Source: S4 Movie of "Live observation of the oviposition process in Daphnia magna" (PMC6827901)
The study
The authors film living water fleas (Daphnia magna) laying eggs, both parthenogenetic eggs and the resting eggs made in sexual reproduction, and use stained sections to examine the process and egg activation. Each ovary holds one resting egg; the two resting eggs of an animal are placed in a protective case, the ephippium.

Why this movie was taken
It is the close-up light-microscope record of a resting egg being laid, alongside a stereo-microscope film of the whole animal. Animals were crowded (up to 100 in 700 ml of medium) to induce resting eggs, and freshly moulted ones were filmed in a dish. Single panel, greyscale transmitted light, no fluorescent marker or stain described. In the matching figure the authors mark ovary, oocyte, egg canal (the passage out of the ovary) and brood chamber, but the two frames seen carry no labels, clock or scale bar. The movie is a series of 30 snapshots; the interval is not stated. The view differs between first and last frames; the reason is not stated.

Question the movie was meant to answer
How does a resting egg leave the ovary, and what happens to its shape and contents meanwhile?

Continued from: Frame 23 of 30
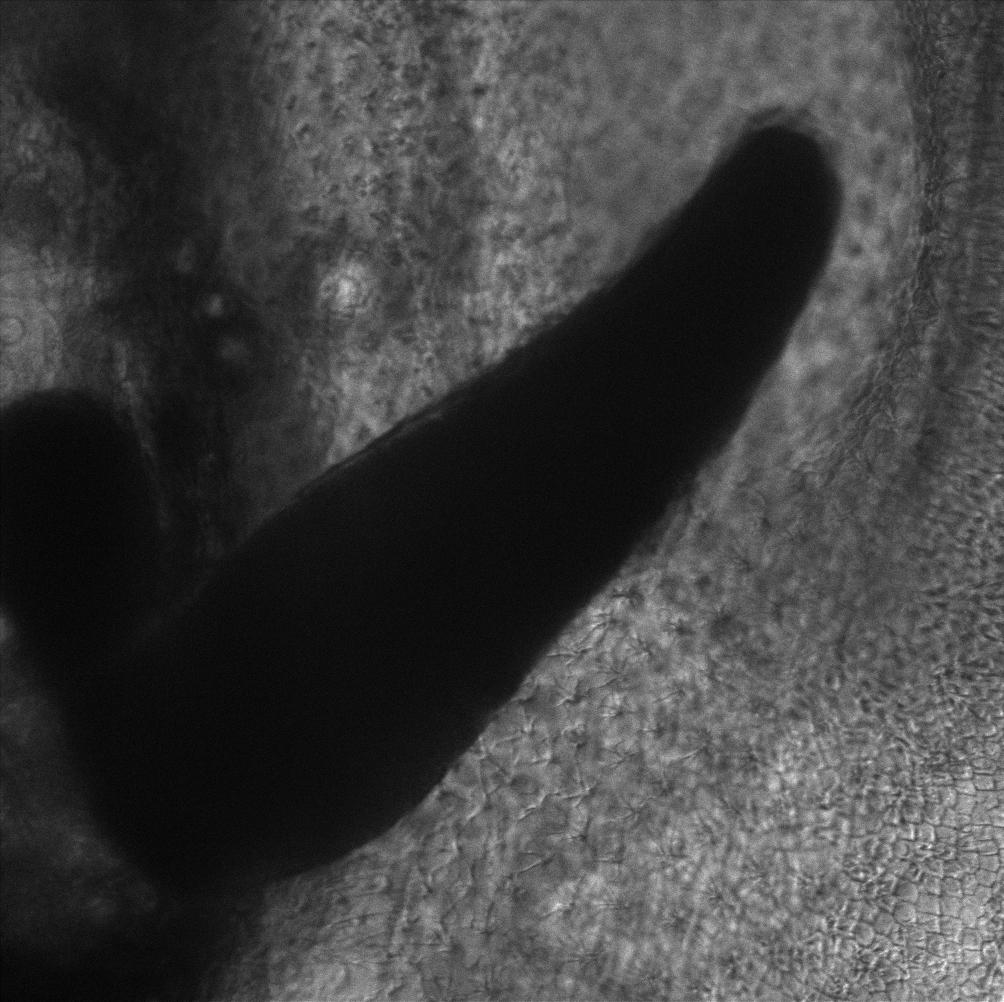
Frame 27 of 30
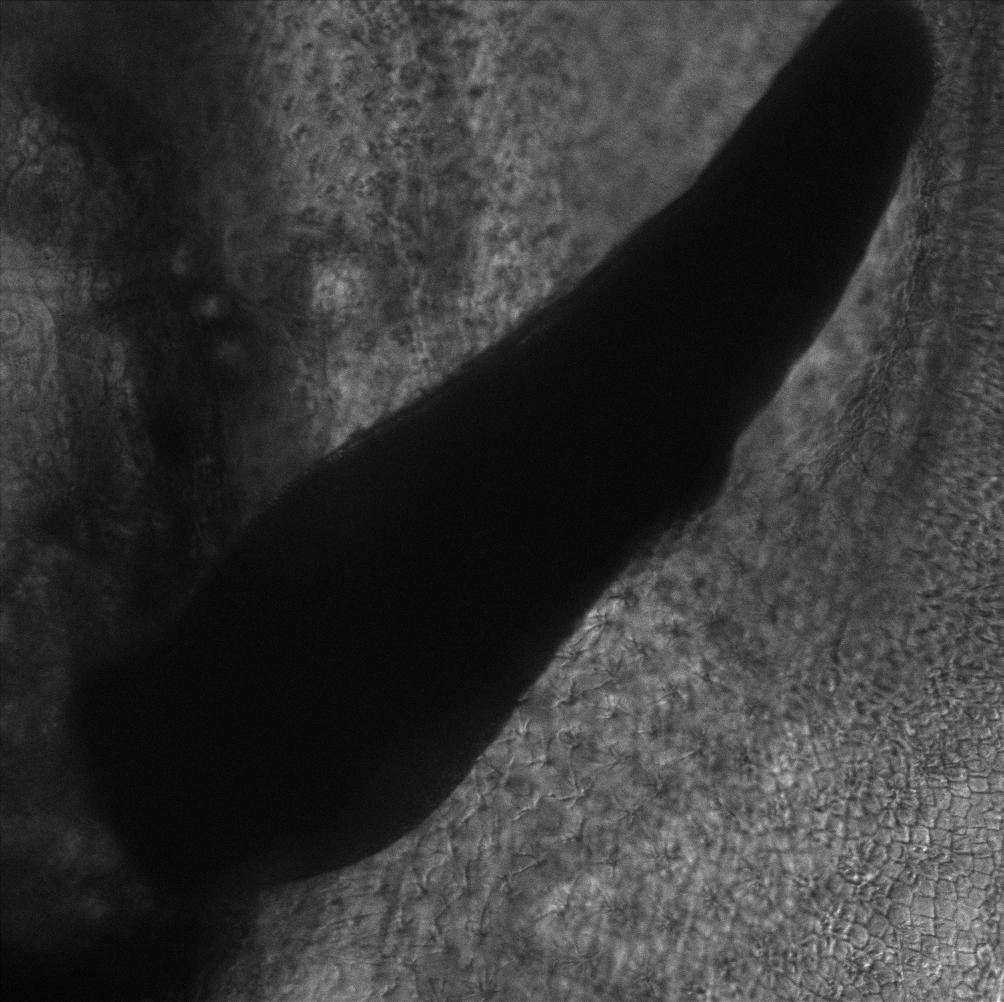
The egg is completing its exit from the ovary. The trailing cap slows for one step, then retreats faster through frame 26; by frame 27 it has merged with the broad base in the brood chamber, leaving at most a blunt corner. A last piece could still be hidden by the opaque yolk. The front does not share this acceleration: it advances almost evenly, by about 4% of the emerged length per step. The remnant in the ovary is shrinking and tapering, so each further length of it carries less yolk. Its late dash therefore need not mean that drag has fallen or pressure has risen.

Late inflow also widens the egg. In the last two frames a shoulder grows midway along the side facing the carapace wall. The soft cell may be bulging there under uneven confinement, or something behind it may be coming into view. The emerged part is about one-sixth longer or more, as its tip now meets the edge of view. As the front reaches the fibrous-looking band, probably a carapace fold that does not visibly move, the nose swings toward the globules, perhaps deflected by the fold.

Translucent tissue fills the vacated ovary region with no visible squeezing. The egg has not rounded up, so exit comes before any final shape recovery.

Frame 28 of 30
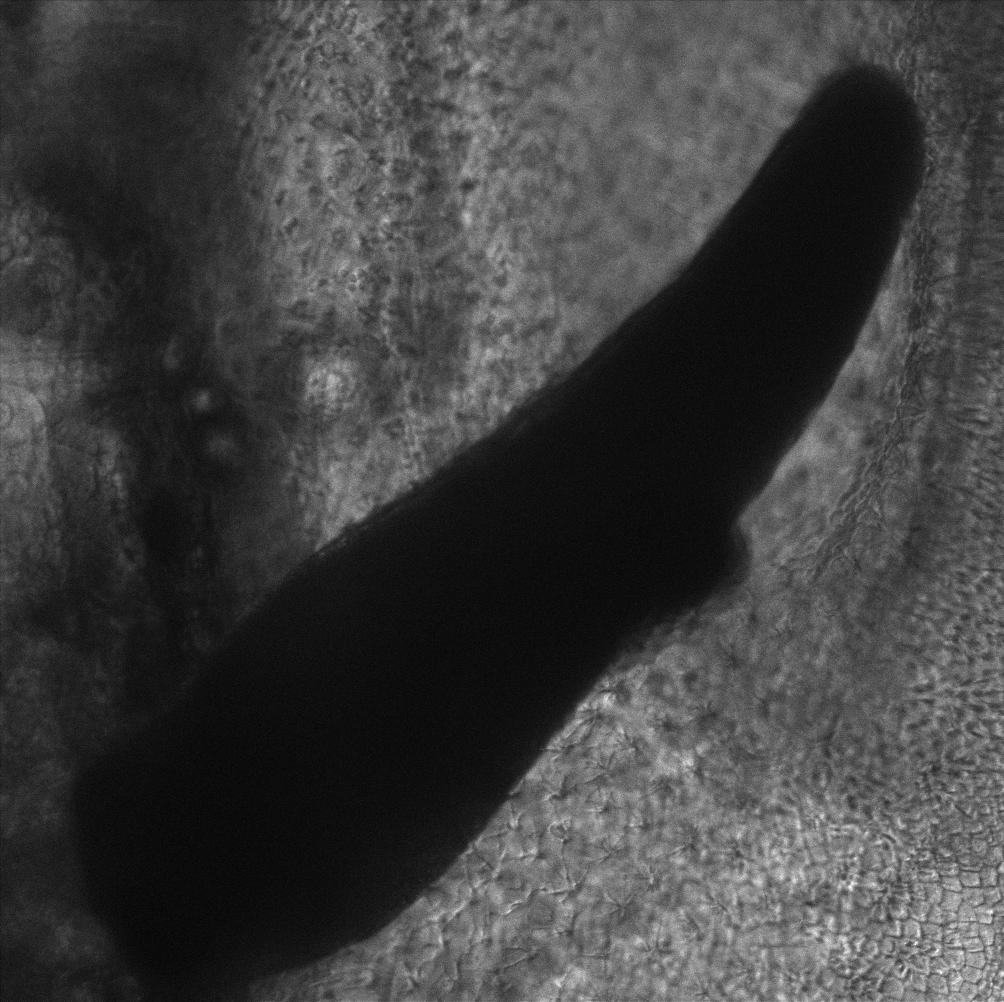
Inflow appears to be over, and the egg is now settling within the brood chamber. Globules and chamber wall shift together, so most of the displacement is a move of the animal or the view. Measured against them, the front has advanced only slightly, though its tip was at the edge of view before. The rear corner has edged a little way from the old canal position, with no opaque strand trailing behind.

The shoulder facing the carapace wall has become a rounded knob with a sharp notch on its front side. The swollen base has slimmed slightly on the same side, so yolky cytoplasm may have moved forward and bulged where confinement is weakest; local surface contraction could do the same. The notch, where two smooth outlines meet at an angle, fits at least as well a second body emerging from behind: the other ovary's resting egg. Opaque yolk hides any boundary between them. The knob's edge transmits some light, so it is probably thin there, or out of focus.

The opposite margin barely changes. The egg is still elongated, so rounding up has not begun.

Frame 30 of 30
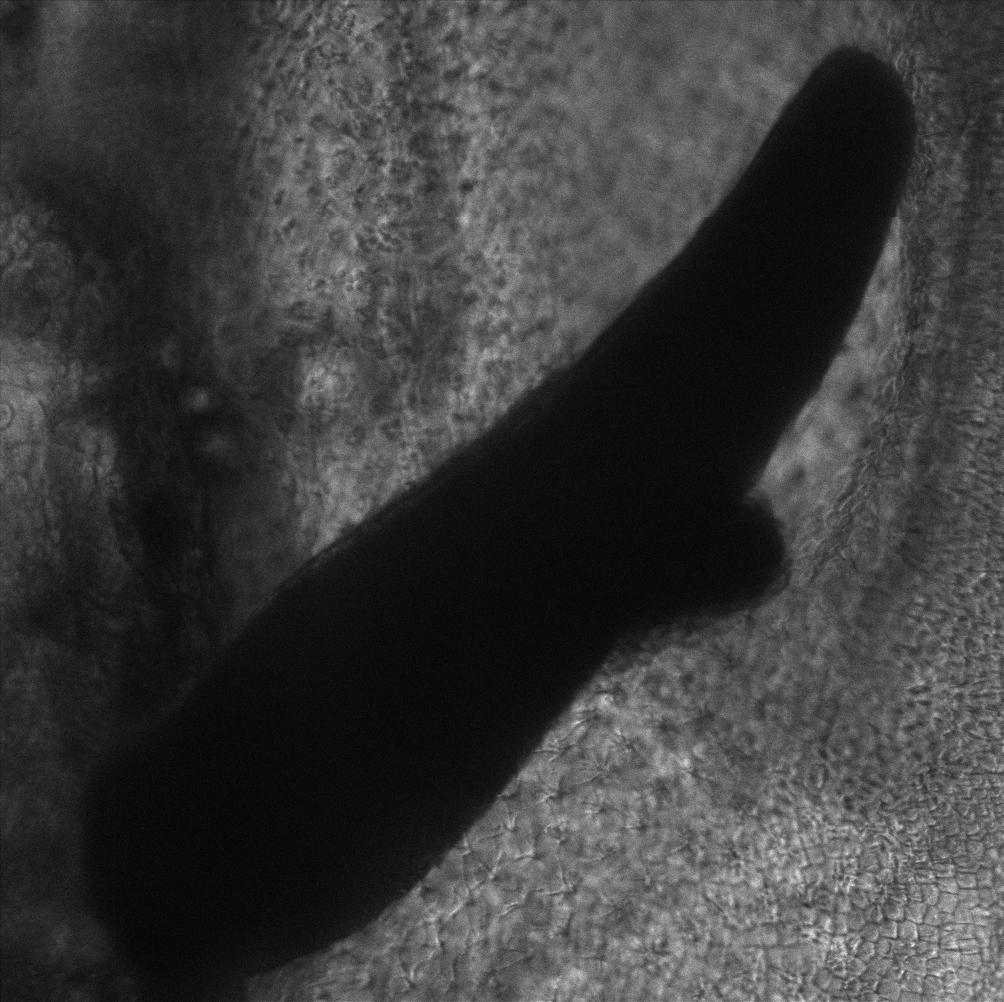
The egg has left the ovary but is still changing position and shape in the brood chamber. The knob facing the carapace wall grows at both steps into a broad, blunt lobe, reaching the fibrous band. Against nearly stationary globules, the rear edges farther from the canal, the base narrows slightly and the nose advances less than 1% of the egg's length. The whole front half also leans away from the carapace wall, by several per cent of its width, while the wall and fold hold still.

Two readings remain. Yolky cytoplasm could be shifting from the base into the lobe through a surface still soft enough to bulge, guided by chamber confinement or local contraction. Or the other ovary's egg is advancing behind this one and nudging it aside. The lobe's smooth, blunt front, and the way this egg's own margin runs straight up to the notch, favour a second egg. In the companion film of a whole animal, two opaque bodies lie overlapped in the brood chamber. Opaque yolk still hides any boundary.

The movie ends with the egg elongated, so it shows that a resting egg exits by flowing and deforming, but not the final shape, internal rearrangement or driving force.

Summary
A sexually reproducing Daphnia squeezes one large, yolk-filled egg from each ovary through a narrow canal into the brood chamber, where the carapace forms the ephippium. Such an egg can pass only if its surface is soft and its contents flow. Frame interval is unknown, so times are frame numbers.

At frame 1 part of the egg is already out, as an oval against the ovary's tapered tip. The oval first widens as it lengthens; its front speeds up until about frame 9, then advances broadly evenly to frame 22 while the base stays at the tip, so inflow mainly adds length. From about frame 17 the egg's rounded rear end is seen in the ovary, retreating toward the canal about one and a half times as fast as the front advances. Both ends jump ahead between frames 22 and 23. By frame 27 the rear has merged with the base, the emerged egg is roughly three times its first length, and translucent tissue fills the vacated region. From frames 26 to 30 a shoulder facing the carapace wall grows into a lobe, the front half leans away from that wall, and the egg is still elongated at the end.

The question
The movie answers partly. The egg leaves through the rear end of the ovary as a continuous, deformable mass: front advance from a fixed base (frames 1–15) and later coupled retreat of the trailing end (frames 17–27) show transfer from ovary to brood chamber. Its shape changes from an oval to a long, tapered body with a lasting bend, and it has not rounded up by frame 30. The contents must flow, but opaque yolk hides any internal rearrangement, egg activation and the canal itself. The start of laying, the final shape and the driving force are not shown. Steady motion favours sustained pressure, although the unknown interval could hide pulses.

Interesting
1. A lobe with a sharp notch appears as exit ends (frames 26–30). It could be yolky cytoplasm bulging through a weak surface, local cortical contraction, or the other ovary's egg passing behind. Its blunt front and the straight margin of the first egg up to the notch favour a second egg, with moderate to low confidence. Focusing through depth, filming both ovaries, or labelling membrane and actin would separate these.

2. Both ends move about twice as far between frames 22 and 23, most simply because that interval was longer. Afterwards the front keeps an even pace, somewhat faster than before, while the rear slows and then speeds up to frame 26. A tapering remnant holding less yolk per length could explain the rear's dash without falling drag or rising pressure; confidence is low. Timestamped video and body-fluid pressure measurements would test this.

3. The ovary empties without a visible squeezing wave, and its rear cap stays smooth. Body-fluid pressure or diffuse wall tension may push the egg, with moderate confidence that no strong local constriction occurs in view. Fast imaging with muscle staining, and laying after muscle relaxants or a drop in body-fluid pressure, would distinguish these.

